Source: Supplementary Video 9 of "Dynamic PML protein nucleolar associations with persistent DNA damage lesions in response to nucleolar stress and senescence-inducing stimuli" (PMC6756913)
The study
The authors treat human non-cancerous cells with doxorubicin, a topoisomerase II inhibitor that damages DNA, at a senescence-inducing dose, and use live and high-resolution microscopy to study PML at the nucleolus. PML is the structural component of PML nuclear bodies and was already known to associate with nucleoli under some stresses.

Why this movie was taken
It is one of a group of time-lapse clips (Videos 8-11) following individual PML structures at nucleoli. The cells are RPE-1 hTERT (immortalized human retinal pigment epithelium) stably expressing EGFP-PML IV, in 0.75 µM doxorubicin. The single grey channel is taken to be EGFP-PML IV; no nucleolar or DNA marker is described for this experiment. The authors name the structures by their 2-D outline: caps, circles or forks. Imaging used a 40× objective at 37°C, in sessions 2-24, 24-48 and 48-72 h after drug addition. Which session this clip comes from, the frame interval and the scale are not known; no clock or scale bar is visible in the frames supplied.

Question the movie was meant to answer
Does the shape of a PML structure at a nucleolus stay the same or change over time during doxorubicin treatment, and if so, how?

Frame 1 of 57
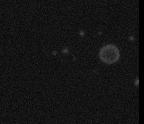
PML protein, the scaffold of PML nuclear bodies, has assembled here into a round shell, most likely around a nucleolus or material derived from one. EGFP-PML IV is stronger at its rim and weaker but still present inside, as expected of a hollow shell blurred by out-of-focus signal, though some PML in the interior is possible. In the authors' terms this is a circle. The much smaller spots scattered nearby are probably ordinary PML bodies, so PML is split between two kinds of assembly. Neither nucleolus nor nuclear edge is marked, so which spots share a nucleus with the circle is uncertain.

In other work, PML's RBCC motif and SUMOylation build these bodies, which recruit client proteins and normally stay apart from nucleoli, where RNA polymerase I transcribes rDNA. Doxorubicin traps topoisomerase II on DNA, causing breaks, and also inhibits rRNA synthesis; the stressed nucleolus reorganizes, and PML IV can bind its surface. The circle suggests that this response is already under way, although one frame cannot show how it formed. The movie asks whether the shell is a stable endpoint or a stage that opens into a cap or fork, shrinks, or breaks up.

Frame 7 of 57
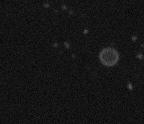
The PML shell held its form: EGFP-PML IV still makes a closed round rim, with no gap, tail or lasting dent that would turn the circle into a cap or fork. The rim is slightly crisper than at the start, but its sharpness fluctuates and the diameter barely changes, so focus could explain this as well as added PML. Stability here probably means continued scaffold cohesion, even if individual molecules exchange, which total fluorescence cannot reveal.

The small PML bodies stay separate, and none visibly fuses with the shell or buds from it. Several on different sides shift around it as if turning together, by roughly ten degrees, which suggests that they share a nucleus with the circle and that this nucleus is rotating. Those on one flank fit less well, so local chromatin movement or another nucleus remains possible. The bodies newly seen farther away could have moved into view or focus, so they are not evidence of new assembly.

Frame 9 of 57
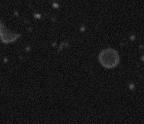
A second nucleus, probably that of a neighbouring cell, has moved into view carrying its own large PML structure: an open bowl with a tapering arm, closest to the authors' cap, though the field edge cuts it off. Between successive frames the bowl and many of the small PML bodies near it are displaced by more than a circle's diameter, while the bodies around the circle shift only slightly. That mismatch argues for separate nuclei, most likely through cell migration, with the cytoskeleton pulling the nucleus along. The bowl was already open when first seen, so it says nothing about how caps form.

The circle stays closed. It looks about 5% wider with a thinner rim, which could mean slight expansion or a focal plane nearer its equator. Nearby bodies no longer turn together clearly, so the rotation I proposed is weaker, and some distant bodies seen earlier probably belonged to this second nucleus.

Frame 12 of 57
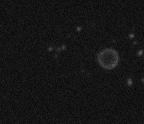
The neighbouring nucleus has moved out of view, taking its open PML cap with it. The cap is gone one frame later, and its small PML bodies are gone a frame after that. Departure over successive frames fits cell migration better than PML disassembly, although whether the cap persisted is unknown. The clip probably is cropped to follow the circle, which stays centred while the recorded image edge slips away early on, so only relative movement of the two nuclei can be inferred.

The PML bodies left behind probably share the circle's nucleus. Those on one flank and the loose cluster on the other move in opposite directions, as if turning around the shell by about 5 degrees. Such movement partly revives the rotation I had called weaker, but its sense is now the reverse of the earlier turn, so this nucleus may rock rather than turn one way. Unequal shifts suggest tilting or local chromatin motion too. The cluster's faint bodies rearrange without clear fusion.

The circle remains closed and nearly the same size. Its rim looks more distinct against a dimmer interior, supporting a hollow shell, though focus may contribute. The neighbour's passage brought no visible change to it.

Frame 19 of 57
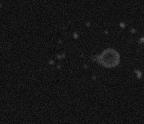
The PML shell is losing its round symmetry: one side has drawn into a point and then a faint tail, while the rest stays closed. The rim facing the loose cluster of small bodies is slightly angular at first, becomes clearly teardrop-shaped by frame 15, and carries a short, diffuse extension by frame 19. This persistent change exceeds the earlier flicker. EGFP-PML IV may be extending along nucleolar material or chromatin attached there, or local tension may be pulling the shell outward. A pre-existing tail tilting into focus is another possibility. The structure is not yet a fork, and nothing has separated.

The small bodies on opposite flanks now turn in the same sense by roughly 15 degrees, strengthening the case for nuclear rotation, while several faint bodies appearing suggest tilt or focus change. Two bodies on the flank away from the tail come together, leaving one bent shape through frame 19; this could be contact, early fusion or overlap.

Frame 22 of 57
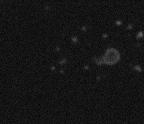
The PML shell is remodelling: its closed part shrinks as the tail becomes substantial. The tail first lengthens as a narrow neck, then broadens by frame 21 into a blunt, diffuse lobe that persists, while the round part loses roughly 15-20% of its diameter. This pairing suggests that EGFP-PML IV, and perhaps the nucleolar material it coats, is shifting from shell to tail. The structure's total EGFP signal also falls by about 10%, so new recruitment is not needed to explain the tail, but some signal is lost or leaves focus and the transfer is not shown to be complete. Tilt could contribute. Whether the cavity opens into the lobe is unclear. The outline has left the simple circle, but nothing has separated.

The small PML bodies on all sides now turn together by about 7-8 degrees, the clearest evidence yet that one rotating nucleus holds them and the shell. The tail swings the same way, somewhat farther, so it probably moves with the nuclear interior while also bending or shifting its base. The two bodies that met on the far flank remain one elongated shape, favouring lasting contact or fusion over chance overlap.

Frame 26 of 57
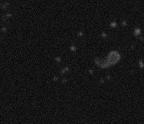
The PML shell is opening out into a two-part structure: a smaller, still-rimmed round end continues into a curved, bowl-like arm. EGFP-PML IV first marks the tail's outer edge as a thin arc around a dimmer interior, then by frame 26 forms a broad arm whose tip curls back, leaving a concave, open side. The tail therefore now looks like a curved sheet rather than the solid lobe I described. With the round end narrowing further, part of the shell may be unrolling, or PML may be spreading along newly exposed nucleolar material. A change in viewing angle could exaggerate this. The outline now combines a circle and a cap, approaching a fork, without separation.

The small PML bodies all around turn together by another 10 degrees or so, nearly as a rigid set, so nuclear rotation continues. The arm's curl does not follow that rotation, which points to genuine bending. Distant bodies entering the field probably belong to a neighbouring nucleus, perhaps the earlier one returning.

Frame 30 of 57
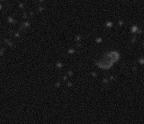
The PML shell now seems to lose its closed end: by frame 30 EGFP-PML IV forms a continuous wavy band along one side, hooking over at the former round end and sweeping into the arm, with only dim signal between them on the opposite side. The round end first looks filled, then its rim thins on the arm side from frame 29. This moves the outline from circle-plus-cap toward an open cap or fork, probably because the scaffold parted or thinned there, exposing the material it enclosed. Tilt could hide the missing side, so two or three frames are weak proof of opening. The arm's curled tip flattens, so that curl was not a lasting bend.

The small PML bodies around it turn together by another 6-8 degrees, although one beside the shell moves farther inward, probably by local chromatin motion. The merged far-flank pair stays joined but now lies at the field edge, which partly cuts it off, so its apparent rounding does not show that fusion is complete. A doublet in the loose cluster separates, showing that contact need not fuse. The neighbouring nucleus's bodies move closer, most likely through cell migration.

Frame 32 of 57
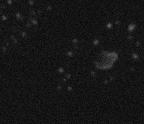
The PML structure seems to be settling into a single broad cap rather than a fork. After a briefly blurred, filled-in look at frame 31, EGFP-PML IV runs as one curved band. The waist between the former round end and the arm has largely smoothed out, and the concave side faces the loose cluster. This favours the opening I had called weakly supported, perhaps because the scaffold relaxed across a shared nucleolar surface after the round end lost its separate rim. However, a faint lip now extends from the hooked end and dim signal fills the hollow, so thinly spread PML or an out-of-focus wall may still cover the open side.

The surrounding small PML bodies turn together by another 4 degrees or so, so nuclear rotation continues more slowly. The body beside the shell again moves inward slightly but does not touch it. On the far side a faint body beside the brightest one runs into it at frame 31 and is no longer separate at frame 32, which could be contact, fusion or overlap. The neighbouring nucleus's bodies barely move at first, then shift together toward this nucleus, fitting uneven cell migration.

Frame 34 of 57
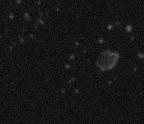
The PML structure is rounding out again: the broad cap becomes a deeper, nearly circular bowl with one faint side. It stays a blurred band through frame 33, then by frame 34 EGFP-PML IV forms a thinner rim around a wider dim hollow. The lip from the hooked end has enlarged into a pale dome, while the wall facing the loose cluster remains weak. The scaffold is probably relaxing over a rounded surface, although a tilted or refocused bowl would look similar in a single frame. The structure's total signal rises by roughly 10% as the dome appears, which fits a wall coming into focus or some added PML. I should soften "single broad cap": a thin wall may have persisted, so complete opening is unproven.

Most surrounding PML bodies still turn together, but only by a few degrees. Two bodies in the loose cluster roughly halve their separation without touching, one moving against the rotation, which suggests local chromatin motion. The pair that merged earlier on the far flank, compact at frame 32, is elongated again, so its two parts may not have fully fused, or a lengthened body is turning. The neighbouring nucleus's bodies jump nearer together, then drift back slightly, fitting uneven cell movement.

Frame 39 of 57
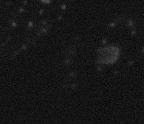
The PML structure keeps its asymmetric cap while its outline turns from round to angular. EGFP-PML IV stays strongest along the wall away from the loose cluster; the adjoining edge flattens and meets this wall at a corner, while the cluster-facing side stays weak through frame 38. So the rounding in my last note did not lead to reclosure. The scaffold is probably flexing over a deforming nucleolar surface, although thin PML may still span the weak side.

By frame 39 the structure looks evenly filled and the loose cluster nearly vanishes, while the neighbouring nucleus's bodies stay distinct. This nucleus has therefore probably tilted or shifted in height, and the filling is not evidence of new PML inside.

Collective rotation largely pauses. Two small bodies on opposite sides approach the shell without visible contact, one also swinging partway around it, so local chromatin motion or tilt is likely. A broad PML patch enters with the neighbour's bodies, possibly its earlier cap.

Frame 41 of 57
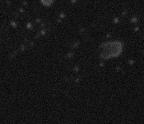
The PML structure is still a hollow, lopsided cap. As the plane sharpens, the even filling resolves into a dim interior bounded by EGFP-PML IV, strongest along the wall away from the loose cluster. The cluster's bodies reappear at the same time, supporting tilt or a height shift rather than PML entering and then leaving the cavity.

Two limbs now run from the thick wall toward the cluster. The longer one shows first, in frame 40, and the opposite limb is clearer by frame 41, making a deep U with a weak end. The scaffold probably still coats an elongated nucleolar surface unevenly, though a thin wall could close that end. The two limbs hint at a fork, but two frames cannot separate new extension from restored focus.

The cap and surrounding bodies move together by roughly a quarter of its width, with little rotation, while most of the neighbour's bodies hardly move. That fits this nucleus being displaced relative to its neighbour, but the view does not say which cell travelled. Two of the neighbour's bodies jump far more than the rest, so its nucleus is probably turning or deforming; more of its large PML patch enters view.

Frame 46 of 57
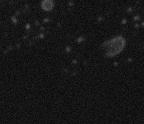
The PML structure now holds a fork-like form: EGFP-PML IV keeps a thick closed wall and two limbs around a dim hollow through frame 45. This persistence supports the U-shape I had left uncertain. By frame 46 the limbs are shorter and less distinct, so the gap may be partly filling or tilting out of focus.

A small PML body beside the cluster-facing end disappears as a separate spot at frame 42, just as the nearest limb reaches its position and gains a knob-like tip. It may have docked with the structure, perhaps fusing through shared PML scaffold interactions, although overlap is possible. Away from the structure, two small bodies between the cluster and the neighbour, still apart at frame 45, give way at frame 46 to one elongated body whose signal about equals their sum. That favours joining over loss of one body, though it happens in a single step.

The surrounding bodies shift and turn by about 4-6 degrees, mostly in the last step and opposite in sense to the long earlier rotation, while the structure's edges tilt by roughly 15 degrees the other way. It is probably reshaping or pivoting within the nucleus.

The neighbour's large structure now shows a nearly circular rim. If it is the earlier cap, it has changed shape or is being viewed from another side.

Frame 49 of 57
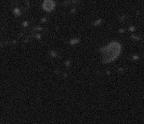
The PML structure is moving back from a fork-like form toward a filled cap, though the change is not yet secure. At frame 47 EGFP-PML IV still forms a thick bent wall around a hollow. Over the next two frames the hollow fills with signal and the limbs merge into a broad, fading edge facing the loose cluster. The blur at frame 48 also affects the small bodies, so tilt or focus explains part of this. By frame 49 many of those bodies are distinct again while the hollow stays filled, so a thin PML-coated wall may be turning toward view or the scaffold folding inward.

Rotation of this nucleus continues in the new sense, opposite to the long earlier turn: around the cap, the small bodies turn together by roughly 7-10 degrees while everything shifts, fastest in the last frame. The nucleus therefore rocks rather than spinning one way. One cluster body moves outward well beyond that rotation, suggesting local chromatin motion. The elongated body that formed toward the neighbour stays single, which favours lasting contact or fusion. A body newly entering on the far flank probably belongs to this nucleus.

The neighbour's large structure stays round.

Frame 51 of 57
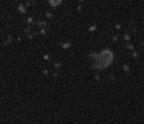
The PML structure is reopening toward a fork-like cap rather than completing the filling I described. EGFP-PML IV resolves first as a sharper rim around a dimmer interior, then as a rounded, thick-walled end with a faint limb reaching toward the loose cluster, set off by a concave notch; the opposite edge stays broad and fading. The small bodies also sharpen, so tilt or focus probably explains much of this and the earlier filling. The new notch suggests real bending of the scaffold as well, perhaps along an irregular nucleolar surface, but it is clear only in the last frame.

The surrounding bodies, including the cluster, turn together by another 6-8 degrees. An elongated body on the thick-wall flank resolves into two that move apart, so that shape was probably contact or overlap.

The two nuclei slide past each other and end slightly closer. The neighbour's bodies and large structure shift first and this nucleus then shifts the opposite way, but the relative step is about the same both times. A view re-centred between frames would give that alternation, so its timing does not show which cell moved; stage drift alone cannot explain the relative motion.

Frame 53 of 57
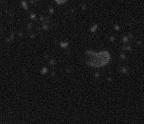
The PML structure is becoming a flatter, kidney-shaped cap rather than splitting into a clear fork. EGFP-PML IV keeps the concave notch through all three frames, though shallower at frame 52, which strengthens the case for real bending. The faint limb beside it becomes clearer, and the structure loses about 15% of its height while its length hardly changes. The scaffold is probably flexing over an irregular or deforming nucleolar surface. The cluster-facing edge stays weak, and dim signal still fills the interior, so reclosure is unproven and tilt may contribute.

The surrounding bodies turn by only about 3-5 degrees, so rotation slows. One thick-wall-flank body moves much farther toward the cap without touching it, consistent with local chromatin motion. In the cluster, one bright body fades or vanishes as another nearby becomes larger and brighter; this could be fusion, but a faint spot near the original position makes focus change equally likely.

The neighbour's bodies and large structure slide together toward the field edge as this nucleus shifts the other way. The gap between the two groups narrows slightly, so the nuclei are passing rather than parting.

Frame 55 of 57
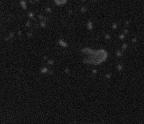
The PML structure is moving back toward a lopsided fork. The EGFP-PML IV limb beside the notch changes little at frame 54, then reaches farther and broadens at its base by frame 55, while a fainter opposite limb leaves the end between them weak. The thick rounded wall and notch persist, so the scaffold is probably still bending around an uneven nucleolar surface. My "flatter cap rather than fork" described a passing shape. Some small bodies also sharpen, so tilt or focus may help reveal the limbs, and one frame cannot prove growth.

The structure and the bodies around its thick wall shift together toward the loose cluster, mostly in the last step, with little rotation. The cluster barely moves, so either this nucleus is shortening or tilting, or some cluster bodies belong to another nucleus. Two elongated bodies, one beside the notch and one toward the neighbour, turn in opposite senses, suggesting local chromatin motion. The neighbour's large structure hardly changes.

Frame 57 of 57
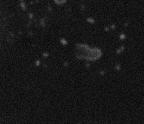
The PML structure ends the movie as a fork. Two EGFP-PML IV limbs persist and separate as the hollow between them dims, first partly at frame 56, then clearly at frame 57. Overall length hardly changes, so the scaffold is more likely opening or thinning between the limbs than growing, although tilt could help reveal the gap. Across the clip, a closed circle became tailed, then shifted among cap- and fork-like forms without a clear split, so its shape is not fixed.

On the thick-wall flank, two or three small bodies give way to one brighter, elongated body that then rounds up. Its signal is about 15% above that of the two nearest bodies combined. That sequence favours fusion, as in liquid-like condensates, though a third body, focus or overlap is possible.

The surrounding bodies, cluster included, turn together by roughly 4-5 degrees while shifting, which weakens my suggestion that some cluster bodies lie in another nucleus. One elongated body toward the neighbour turns the opposite way, so it reorients locally.

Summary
PML scaffolds nuclear bodies and, under doxorubicin, can also coat stressed nucleoli. In this nucleus, EGFP-PML IV began as a closed round shell, probably around nucleolar material, with small PML bodies nearby. The shell stayed closed through about frame 12, widening by roughly 10%. By frame 15 it was teardrop-shaped, and by frame 19 it had a faint tail. During frames 20-26 the tail broadened into an arm while the round part shrank, suggesting that scaffold or coated material shifted between them. From about frame 30 PML formed an asymmetric cap, which rounded into a bowl at frame 34, became U-shaped or fork-like around frames 41-45, appeared filled at frame 49, and ended as a two-limbed fork at frame 57. It probably flexed and thinned unevenly over a deforming surface, without visibly splitting. The nucleus meanwhile rocked: its small bodies turned by about 45-50 degrees one way through frame 34, paused, then turned back by about 20 degrees from frame 45. A neighbour moved past, and the view probably follows the structure, so only relative movement is known. Tilt and focus probably exaggerated some shapes. Time in hours is unknown.

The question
The shape changes. This PML structure went from a circle (frames 1-12) to a tailed circle (15-19), a circle with an arm (22-26), a cap or bowl (30-39), and fork-like forms (41-45 and 57), with a fuller cap between (49). The later changes went back and forth, so cap and fork are not clearly successive stages. The answer is clear for loss of the circle, because the tail persisted and grew while the small bodies stayed distinct. It is partial for the later cap-fork changes, where tilt matters. Later work describes such structures as interconverting, with bowls extending into funnels or wrapping the nucleolus as balloons [PMC11466457]; this clip runs from a closed shell to an open one, and another clip of the group (Video 11) shows a cap becoming compact and round, so change is not only one-way. One structure without a nucleolar marker cannot show how common each route is, or what drives it.

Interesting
The structure's long axis turned the same way as the surrounding PML bodies, but farther: about 55 degrees against 45 up to frame 34, then about 55 degrees back against 20 after frame 46. It may be carried by the nuclear interior while also bending or pivoting within it. I am only moderately confident, since a changing outline also shifts its axis; 3-D imaging with lamin, rDNA and nucleolar markers would test this.

Small PML bodies may join each other or larger assemblies. The best case is at frame 46, where two bodies gave way to one elongated body with about their summed signal, which stayed single to the end. One other body disappeared as a nearby limb gained a knob (frame 42), and two or three gave way to one brighter body that rounded up (frames 56-57). This suggests fusion, with moderate confidence for the first and low for the others because overlap is possible. Photoconverting single bodies and tracking them in 3-D would show whether their PML mixes.

The shell shrank as its tail grew (frames 20-26), while the structure's total EGFP signal fell by about 15-20% and later partly recovered. New recruitment is therefore not needed to explain the tail, but redistribution alone does not account for the lost signal, which may have left focus or dispersed. Confidence is moderate for the shape change and low for the mechanism. Volumetric intensity measurements, with FRAP of shell and tail, could distinguish these.

